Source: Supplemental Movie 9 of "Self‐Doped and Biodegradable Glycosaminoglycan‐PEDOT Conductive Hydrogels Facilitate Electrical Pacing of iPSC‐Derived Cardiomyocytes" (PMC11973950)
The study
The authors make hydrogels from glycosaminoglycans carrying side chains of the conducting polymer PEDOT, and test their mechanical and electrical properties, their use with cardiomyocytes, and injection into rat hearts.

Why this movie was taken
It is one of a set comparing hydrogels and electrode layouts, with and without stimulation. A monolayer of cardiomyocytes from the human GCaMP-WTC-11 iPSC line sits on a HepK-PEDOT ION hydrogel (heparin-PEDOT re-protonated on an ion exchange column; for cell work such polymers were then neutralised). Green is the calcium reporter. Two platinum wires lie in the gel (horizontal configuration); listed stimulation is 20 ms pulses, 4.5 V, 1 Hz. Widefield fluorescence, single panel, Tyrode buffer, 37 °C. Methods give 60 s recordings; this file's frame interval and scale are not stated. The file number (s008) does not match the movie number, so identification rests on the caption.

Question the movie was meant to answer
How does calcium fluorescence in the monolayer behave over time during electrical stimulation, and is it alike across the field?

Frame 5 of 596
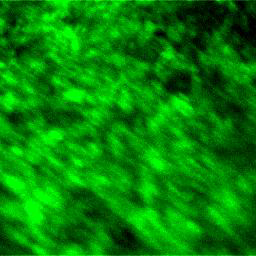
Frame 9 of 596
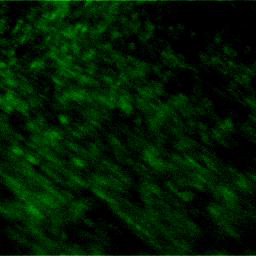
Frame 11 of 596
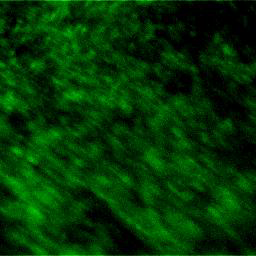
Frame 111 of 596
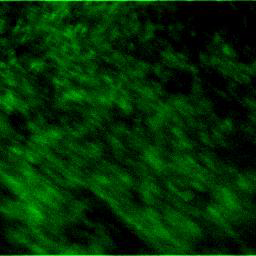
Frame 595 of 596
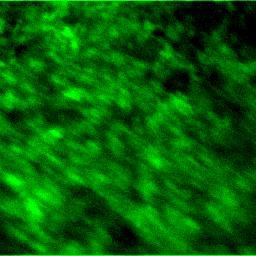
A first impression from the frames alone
Capture fails and recovers in an ordered sequence: 1:1, 3:2, a run of 2:1, 3:2 twice, then 1:1. The sheet answers every 10-frame cycle to 231 and skips 241. It answers 251 and 261, skips 271, then answers every second cycle from 281 to 401. It then gives two pairs (421/431 and 451/461), each followed by a skip, and is regular from 481. The background does not mention lost capture. Randomly missing pulses would not be expected to give this order. A system whose threshold or recovery time drifts slowly up and back through the pacing interval would pass through intermediate ratios on the way in and out, as in Wenckebach-type block. The recovery under continued illumination also argues against irreversible photodamage. The drifting quantity could be cell excitability, electrode or gel interface voltage, or conduction from a distant captured site; the movie cannot say which.

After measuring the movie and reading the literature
Paced heart-cell sheet skips beats near threshold
A sheet of human heart cells listed as paced once per second missed 11 of 59 beats in an orderly pattern and then recovered; beats had been arriving slightly later just before the first miss, which fits a pulse that was only just strong enough, though the pulses themselves were not recorded.

The test that would settle the cause, a record of the pulses, does not exist for this movie. What follows is one recording with one bout of skipping.

The human cardiomyocyte sheet answers 48 of 59 one-second cycles and misses 11, between frames 241 and 471, in the order the first reader gave: every beat, two of three, a run of every second, two of three twice, then every beat. At the misses none of 64 regions beats. The observation holds.

Timing adds what the order alone cannot. In steady pacing a beat's half-rise repeats to 0.006 frame. Before the first miss it slides later over several beats, with the last step largest, in all 64 regions; after the last miss it takes several beats to return to its starting value. All 11 beats after a miss come early. Four of four second beats come late, and three of those are followed by a miss. Rise time is not longer in late beats, so this is a shift and not a slower upstroke.

Other counts limit the claim. Seven of 11 misses follow an early, rested beat, and two of six late beats are followed by no miss. Late second beats may simply follow from a pause. Delay is therefore no reliable warning sign, and classic Wenckebach feedback is not shown. A slow drift of excitability relative to the pulse, across a threshold that depends on recovery time, fits best. I put near-threshold capture failure at about 82% and dropped pulses at about 10%. Alternating polarity is unlikely, because misses fall on odd and even cycles.

What drifted is untested. The shift is nearly uniform, so the hesitation probably arises outside the view. Transients shorten before the first miss but are longer around later ones, so refractoriness may have helped to keep the every-second-beat run going.

None of four other paced movies skips, and the baseline movie beats off the grid. Movie 5, on non-conductive gel, shows a delay creep ending in a reversed entry direction; that a second site took over is inferred.

The paper's Methods raise voltage in 0.5 V steps until pacing is reached, and its threshold plot puts this gel near the captioned 4.5 V. A thin safety margin is thus expected. The text concedes that a few horizontal samples did not pace properly, mainly control gels, but in the parts read does not mention these misses. N:M locking in human iPSC spheroids is in print. What remains new is an unprompted passage through such ratios at one setting, in one recording presented as representative.

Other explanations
1. Stimulator or contact dropped pulses (about 10%). Deliberately not excluded: no log. Early post-skip beats and late second beats could follow any pause. Against: the creep before the first skip and late delays during recovery need another cause. A failing contact that weakens the pulse is a form of near-threshold failure, not of this rival. Random placing gives non-adjacent skips with probability 0.10 and clustering below about 0.0003, but both tests were chosen after seeing the data.
2. Alternating pulse polarity, one sign ineffective (under 3%). Against: skips fall on both odd and even cycles (cycle numbers 24 and 44 as well as 27-41 odd), from the list in a check.
3. Conduction block on an off-screen path from a captured site (about 25%, overlapping the main claim because weak excitability can act there). Cannot be separated: the site is not in view.
4. Longer refractoriness. Before the first skip transients shorten, against it; around later skips they are longer (5.0-5.3 frames), so a contribution to keeping the 2:1 run going is open. Voltage was not recorded. As sole cause about 5%.
5. Spontaneous rhythm (under 3%): 2:1 beats are 20.00 frames apart, baseline 23.6-25.1 and drifting.
6. Display, splice or focus artefact (under 1%). Slower upstroke mistaken for delay: rise time is not longer.
7. Reversible light effect: not excluded; fluorescence falls throughout while capture recovers.

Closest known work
Nearest: PMC12900431 (opened by keyword). Human iPSC cardiomyocyte spheroids under periodic stimulation show N:M locking as pacing frequency is changed. Same: human cells and ordered stimulus-to-beat ratios. Differs: rate is varied by the experimenter. Left as new: an unprompted passage into and out of such ratios at one listed rate and voltage, with a delay creep before the first miss, in 1 recording.
PMC9319595 (opened): in one patient stimulus-to-beat time grows from 252 to 456 ms at 90 per minute, attributed to the AV node.
PMC5570338 (opened by keyword): capture probability near optical pacing threshold in human monolayers; no ordered sequence in the passages read.
PMC4935945 (abstract only): modelled dynamical Wenckebach block.
From memory, untested: older work on slow recovery of excitability and Wenckebach rhythms in isolated myocytes and chick heart cells; checks did not return it.

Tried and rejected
Duplicates or splices: none. Movement at skipped cycles: none at 8 of 8 checked. Partial responses: none apart from one spot. Slower upstroke posing as delay: rejected. Wave slowing inside the field: not seen. Polarity alternation: skips on both parities. Delay as a reliable predictor of each skip: rejected by count. Longer transients as cause of the first skip: they shorten, but this fails to exclude a role later. A cause peculiar to conducting gel: less likely, as Movie 5 also creeps. Not run: stimulus log, voltage imaging, repeat recordings, Movies 2, 4, 6, 7, 8, 12.

